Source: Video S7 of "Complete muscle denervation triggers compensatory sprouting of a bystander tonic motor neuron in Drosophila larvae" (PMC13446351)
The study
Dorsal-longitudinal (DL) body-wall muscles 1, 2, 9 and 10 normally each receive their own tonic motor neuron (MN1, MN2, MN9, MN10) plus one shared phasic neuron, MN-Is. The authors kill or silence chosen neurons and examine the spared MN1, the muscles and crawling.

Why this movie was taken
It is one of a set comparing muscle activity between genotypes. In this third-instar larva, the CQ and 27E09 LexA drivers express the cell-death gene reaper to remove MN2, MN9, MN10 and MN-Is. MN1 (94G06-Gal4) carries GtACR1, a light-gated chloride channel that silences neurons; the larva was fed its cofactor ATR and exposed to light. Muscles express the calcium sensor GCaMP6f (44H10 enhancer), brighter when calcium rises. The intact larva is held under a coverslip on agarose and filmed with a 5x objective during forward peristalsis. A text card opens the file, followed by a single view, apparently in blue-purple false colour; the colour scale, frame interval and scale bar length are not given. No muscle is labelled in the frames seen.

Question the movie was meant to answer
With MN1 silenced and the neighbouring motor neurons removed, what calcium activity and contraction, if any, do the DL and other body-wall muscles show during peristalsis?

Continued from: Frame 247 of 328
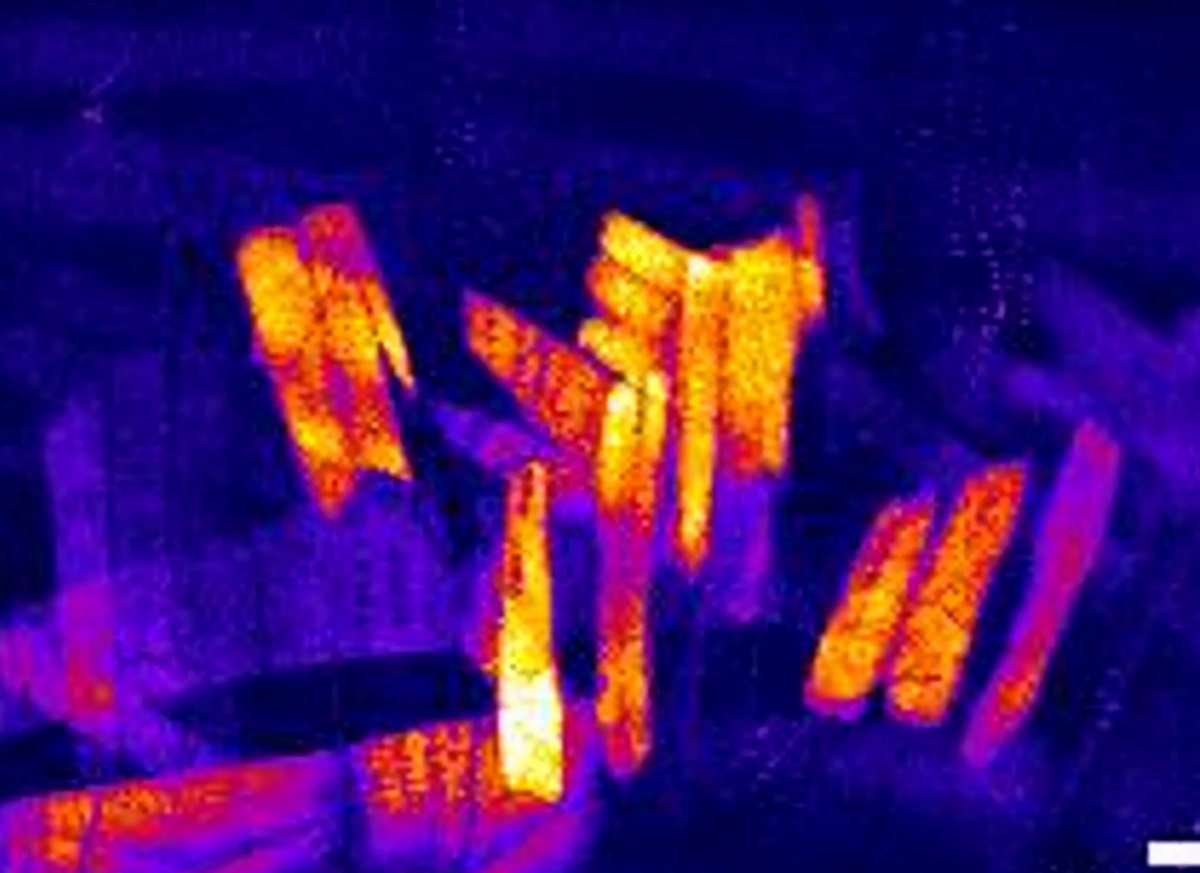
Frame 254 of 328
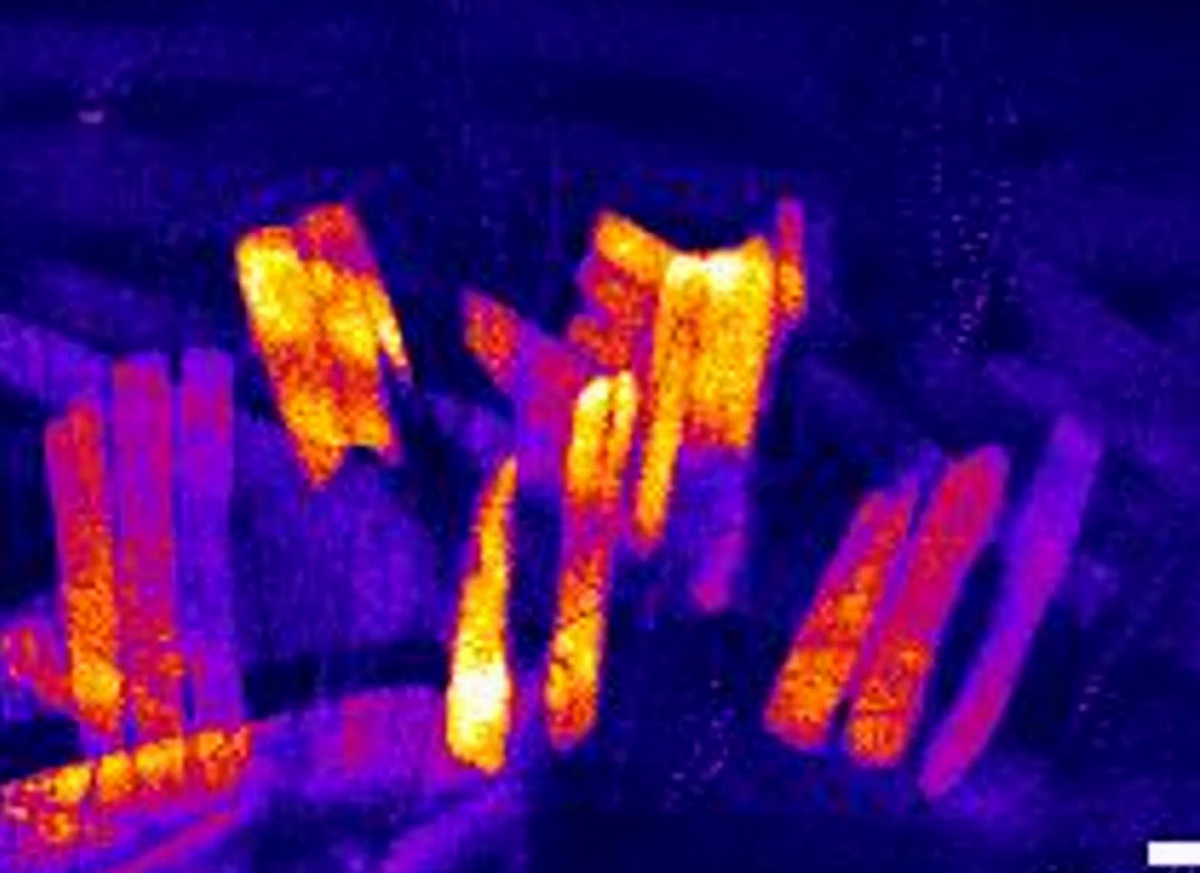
The wave's peak is passing into the third segment, where three parallel upright fibres now carry calcium, highest in the front one. They have the arrangement of lateral transverse muscles, and the dim upright fibre seen earlier is one of them, so the longitudinal-then-transverse order does repeat a third time. The ventral longitudinal fibre brightens as its rear end is drawn forward, and the ventral ends of the side-by-side fibres rise while their dorsal ends hold, indicating active shortening.

In the second segment, the ventral longitudinal and slanted fibres lose calcium while the upright and steep ones are at their peak, again showing earlier relaxation of the longitudinal group. The upright fibres' ventral ends swing forward, probably dragged by the contraction ahead.

The first segment's upright fibres dim and now lengthen, so relaxation lets neighbouring tissue stretch them again.

The DL tissue beside two strongly driven segments stays at its resting level while its segment remains compressed by about a tenth. In the control larva without ATR, the same muscles brighten several-fold as the upright fibres of their segment peak, so this was the moment to expect DL activity, and none appears.

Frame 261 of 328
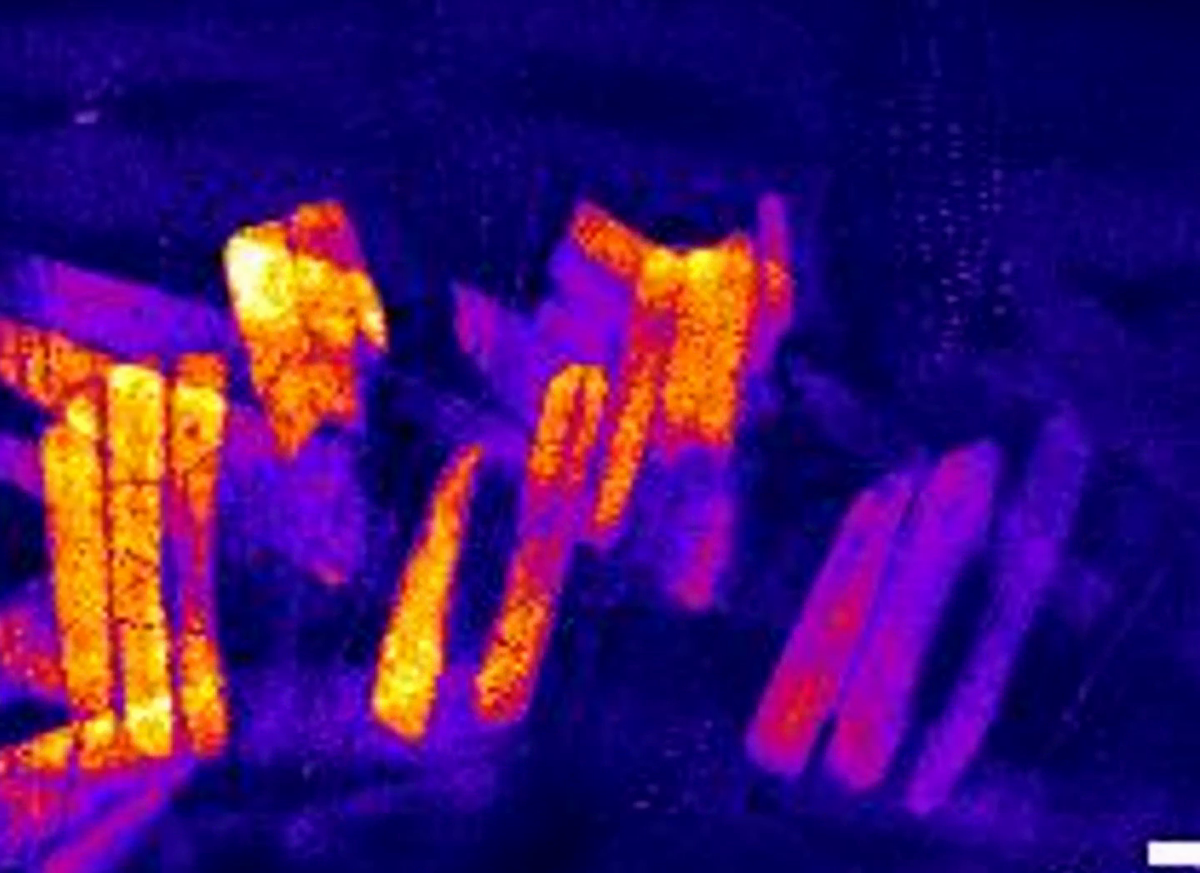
The third segment's transverse muscles are now fully recruited as the second passes its peak. All three upright fibres fill with calcium, the rear one still weakest along its middle, but they are not clearly shorter, so calcium again leads force. The side-by-side fibres keep shortening, their ventral ends drawn up while their dorsal ends hold.

The second segment's upright and steep fibres lose calcium and its obliques fade further. The upright fibres' ventral ends swing forward with only slight shortening, so this is mostly drag from the contracting third segment. The first segment's upright fibres dim and lengthen again, as relaxing muscle does when tension restretches it.

Two slanted bands strengthen in the third segment. Their tilt and lateral position resemble the second segment's obliques, and both lie ventral to the level at which muscles 1, 2, 9 and 10 were outlined in the neighbouring segment, so they are probably not DL muscles. The dorsal tissue remains without a longitudinal glow beside three driven segments, again favouring four inactive DL muscles.

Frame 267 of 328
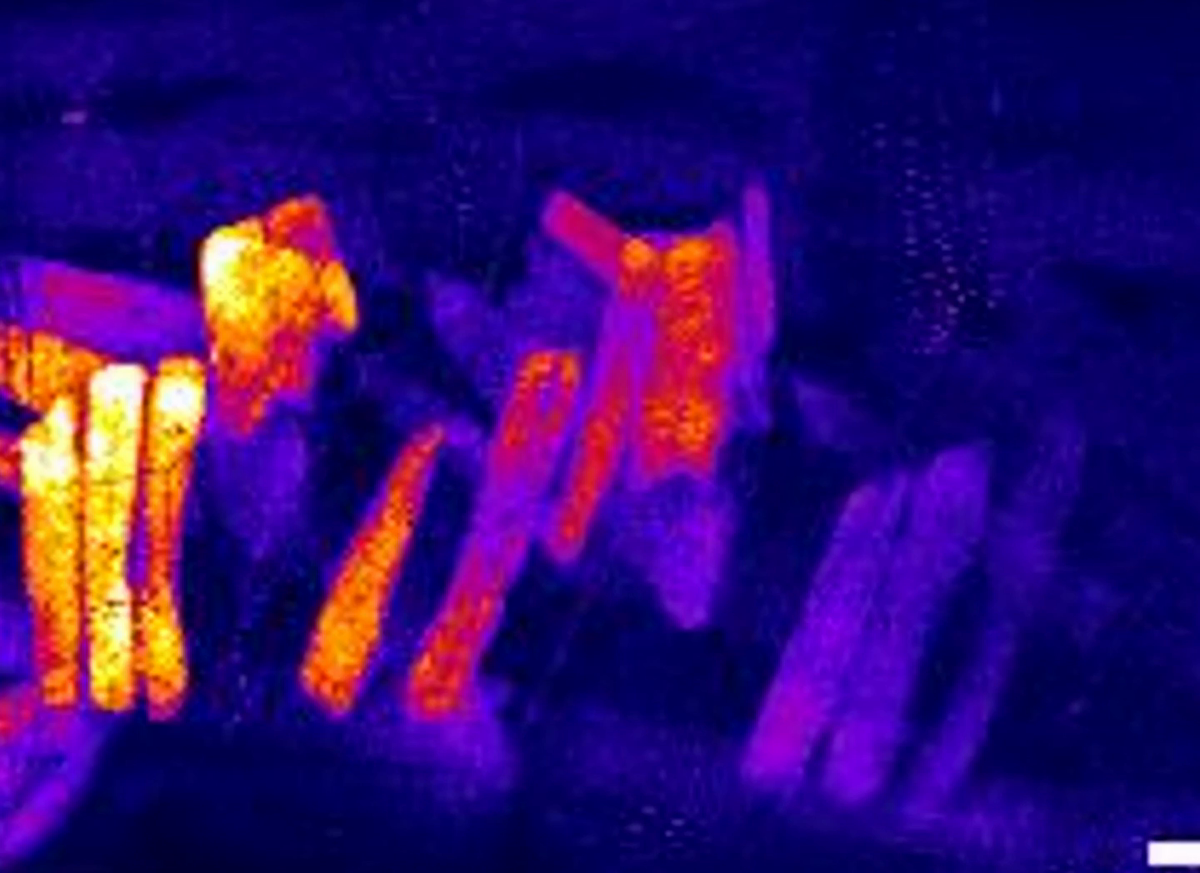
The third segment's upright fibres are turning their calcium into force. GCaMP6f reaches its highest level yet in all three, including the rear one's weak middle, and their ventral ends draw up while the dorsal ends stay nearly level. The shortening missing last time has therefore followed the calcium. The bright ventral longitudinal signal crossing their lower ends has almost gone, leaving a remnant at the field corner, through relaxation, movement out of the field, or both.

The second segment is relaxing. Its upright and steep fibres lose calcium; the steep ones lengthen, probably restretched as force falls. The upright fibres swing forward at their ventral ends with little shortening, so neighbours ahead are probably dragging them. The first segment's upright fibres approach baseline, as expected once motor drive ends and the sarcoplasmic reticulum retrieves calcium.

The dorsal tissue still lacks a longitudinal glow at this peak. It lifts faintly, but in two segments at once and without fibre edges, by only about one-fiftieth of the obliques' rise. A wave would reach the segments in turn, so this is probably stray light or image encoding, and it fits inactive muscles 1, 2, 9 and 10.

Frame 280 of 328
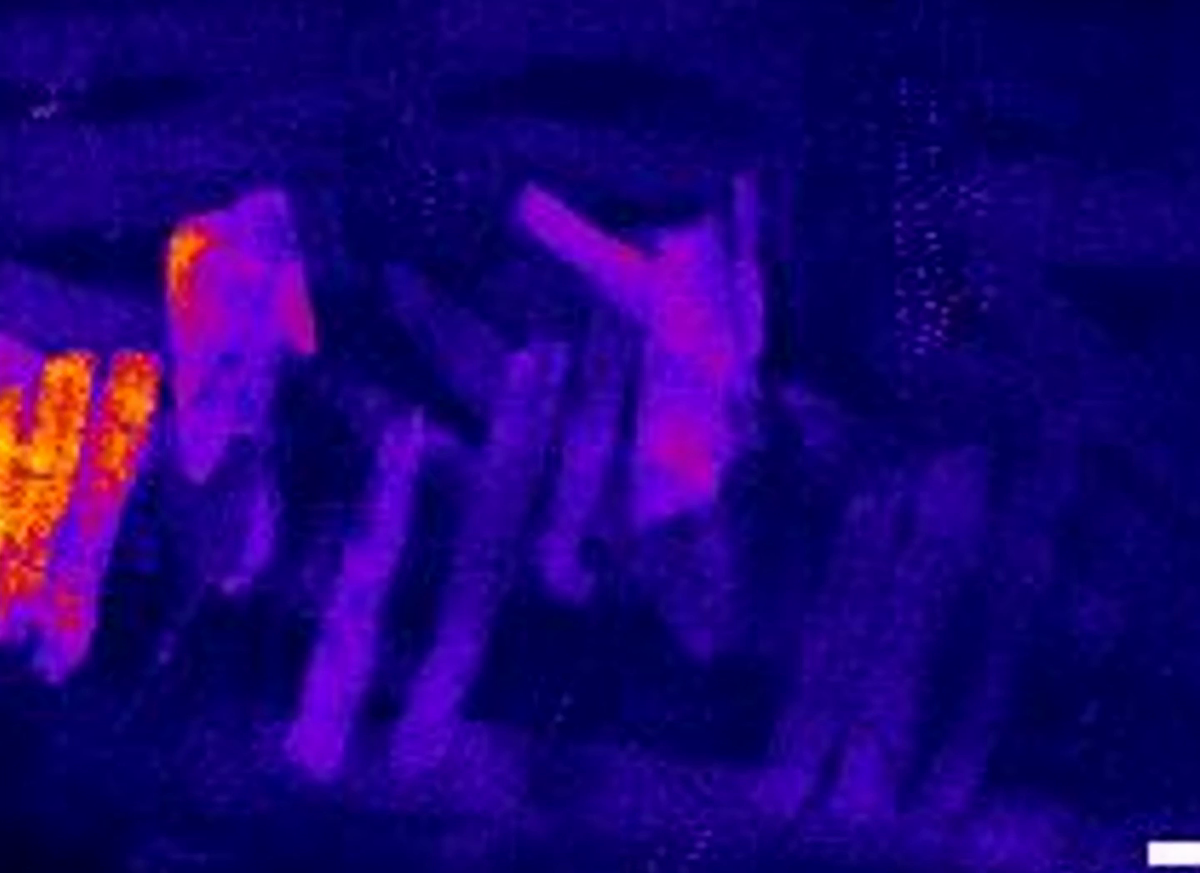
The wave is leaving the field and the body wall is relaxing behind it. In the third segment, calcium falls in the upright fibres, lowest toward their ventral ends, while those ends keep rising and swing forward. Shortening thus outlasts the calcium peak, as expected if cross-bridges release more slowly than calcium is cleared, though GCaMP6f's own decay blurs that lag. Its side-by-side fibres already lengthen as they dim, leaving one brighter patch at a dorsal corner, so the third segment's groups do not relax together.

In the second segment, the upright and steep fibres fade and lengthen clearly, their ventral ends dropping. Restretching now replaces the forward drag seen earlier, while the first segment is near baseline. The dorsal borders of the second segment also move apart again, so its passively shortened DL fibres are being re-extended.

The second segment's dorsal slanted fibre stays relatively bright as its neighbours fade. It lies just ventral to the level outlined for muscle 10 and tilts nearly 40 degrees from the body axis, against about 10 for muscles 9 and 10, so it is probably a spared dorsal oblique such as muscle 11. The dorsal tissue shows no late longitudinal glow, so DL activity was probably not merely delayed.

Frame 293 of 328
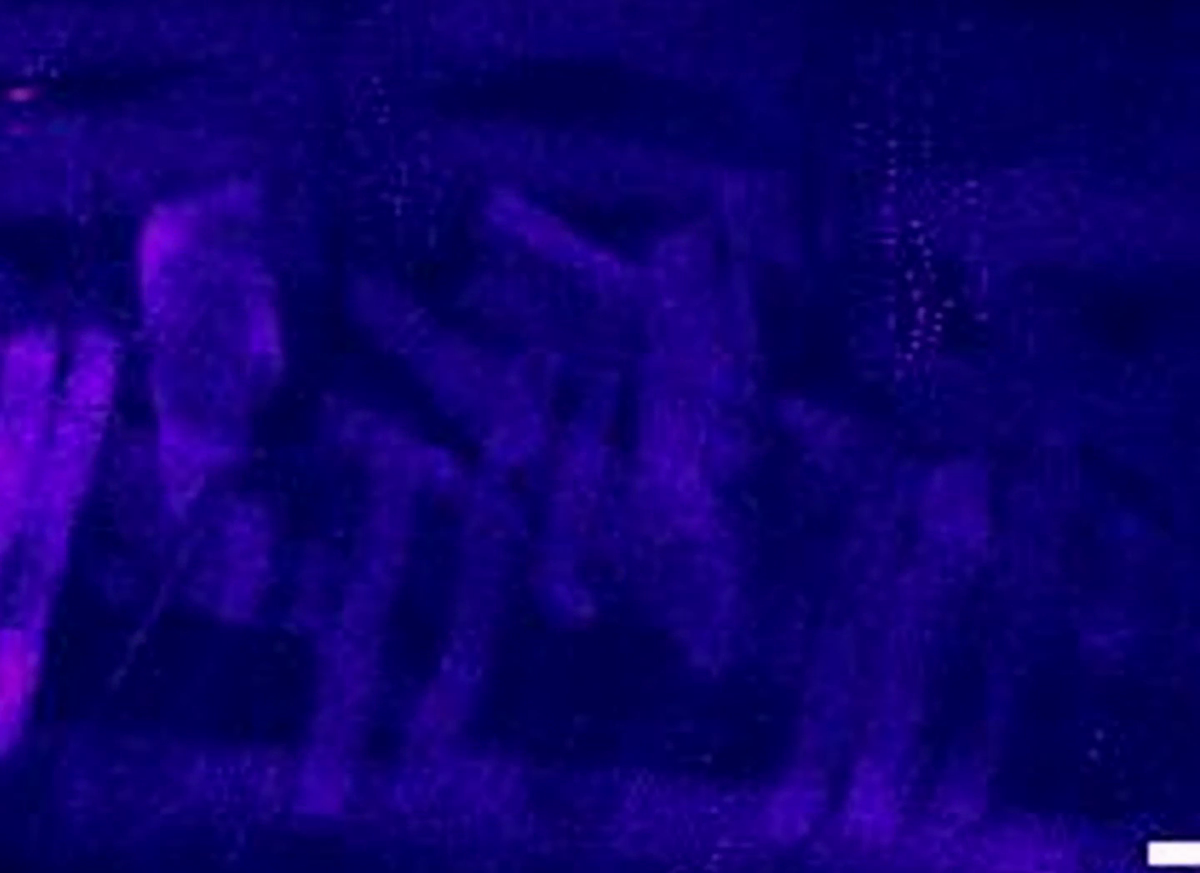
The third segment is now relaxing, so all three visible segments are returning toward rest. Its upright fibres lose most of their calcium and lengthen: their ventral ends drop back while the dorsal ends shift only slightly. This restretch reverses the shortening that outlasted the calcium peak. The front fibre has slid out of the field, and one patch near the ventral ends stays brighter, perhaps overlap with another fibre. The side-by-side fibres fade and lengthen too.

In the second segment, the steep fibres extend further and the upright fibres swing back toward vertical, as expected when tension across the body wall evens out. Its dorsal slanted fibre has dimmed with its neighbours, so its lingering calcium was only a slower decline, as fits a spared oblique.

Small dorsal specks at the forward edge are not fibre-shaped. Muscles 1, 2, 9 and 10 thus show no clear calcium rise through this wave.

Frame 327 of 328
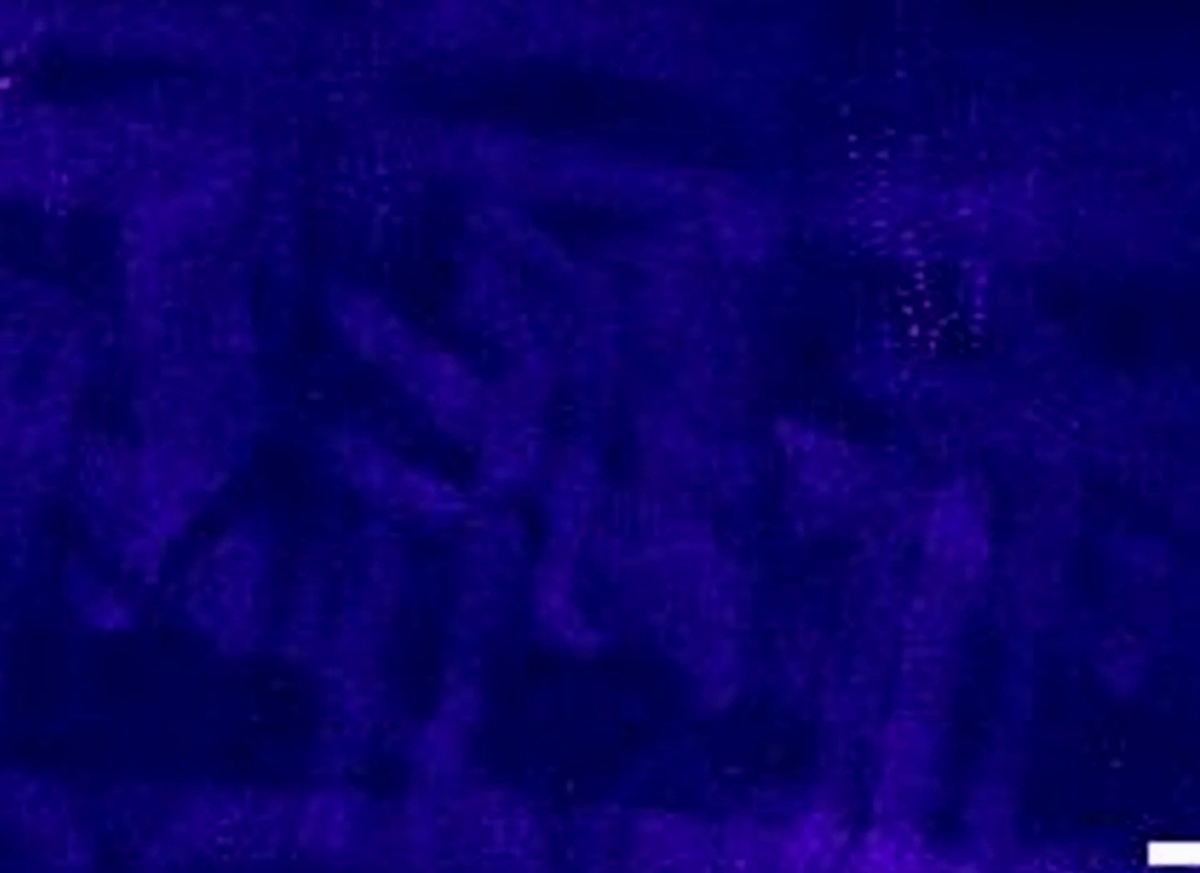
The wave has passed and the body wall is back near rest, with motor drive gone from all three segments. Calcium drains last from the third segment's upright and side-by-side fibres, falling quickly at first and then levelling off. The upright fibres also slide toward the forward edge, so part of their loss is movement out of view. The side-by-side fibres and the second segment's steep fibres lengthen a little more, their ventral ends settling lower, probably as residual force decays and tissue tension restretches them.

The second segment's obliques and a first-segment upright fibre remain faintly visible, probably through baseline sensor. The brighter dorsal slanted fibre has sunk almost into the background, so it did respond to the wave, as a spared oblique should.

No late longitudinal glow appears dorsally, and the dim DL bands and the dark gap between them are still visible, so the muscles are present but undriven. One complete wave therefore supports inactive muscles 1, 2, 9 and 10. This larva alone cannot divide the effect between ablation and GtACR1; that needs the companion larvae in which MN1 was left active.

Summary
Crawling depends on the ventral nerve cord recruiting motor neurons segment by segment. Their glutamate depolarizes body-wall muscle, calcium enters, and force follows. Here reaper is meant to remove MN2, MN9, MN10 and MN-Is, and GtACR1 to silence MN1. Times are frame numbers; each camera image is held for six or seven of them, evenly, and the real interval is unknown. After a title card and a held, labelled image, the muscles are near rest from about frame 123. In the first segment slanted edge fibres brighten first (129–142), the ventral longitudinal follows (149–156) and peaks at 188, and upright, probably lateral transverse, fibres come on from 175. The second segment starts faintly at 175, shortens from about 208 and peaks at 241–254. The third peaks at 254–267. In each segment uprights fire after longitudinals, and longitudinals dim first. Calcium falls and fibres lengthen from about 261 to 293, and rest returns by 327. The dorsal tissue stays dim throughout.

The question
Largely answered for this larva. Ventral longitudinal, oblique and transverse muscles produce strong calcium rises and shorten, the second segment's ventral longitudinal by about two-fifths, so central drive and spared motor neurons work. The areas outlined for muscles 1, 2, 9 and 10 stay at resting level while adjacent fibres fire; a diffuse lift near 267 is only about one-fiftieth of the obliques' rise and spans two segments at once. In the control larva without ATR the same region brightens several-fold. The active obliques lie ventral to the outlines, touching only the rear corner of muscle 10's. The segment's dorsal borders still draw together by about a tenth (247–267), so DL fibres are probably shortened passively. This larva alone cannot separate ablation from GtACR1. A companion larva with the same ablation but no GtACR1 shows active DL muscles, which points to MN1 as the remaining drive. Limits: one wave, one animal, and different display scales between files. CQ also labels the neurons of muscles 3 and 4 in other work [PMC6994239], so losses may extend beyond the four.

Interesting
1. The longitudinal-before-transverse order survives in three segments, but the lag is uneven: from longitudinal to upright peak takes eight camera images in the first segment and two in each of the next. The order is known to persist without sensory feedback [PMC4980426], so DL contraction is probably not needed for it; the uneven lag may reflect a slow wave start or a cropped first fibre. Confidence is moderate for the order, low for the lag. Measure phase lags over many waves against unablated larvae.

2. Resting landmarks end roughly a fifth to a quarter of a segment further forward at 320 than at 123. One wave may therefore advance the body without active DL muscles, through ventral and lateral force. The control's lateral wall moved a similar fraction, by a weaker match. Confidence is low to moderate, because drift or uneven coverslip grip could contribute. Measure stride per wave in free crawling, with and without light.

3. Third-segment upright fibres keep shortening as their calcium falls (267–280). Force may outlast calcium through slow cross-bridge release, or quiet DL muscles may let neighbours stretch and relax differently. Confidence in the lag is moderate and in its cause low, since drag and sensor decay confuse it. Track fibre length and calcium together across genotypes using a faster sensor.

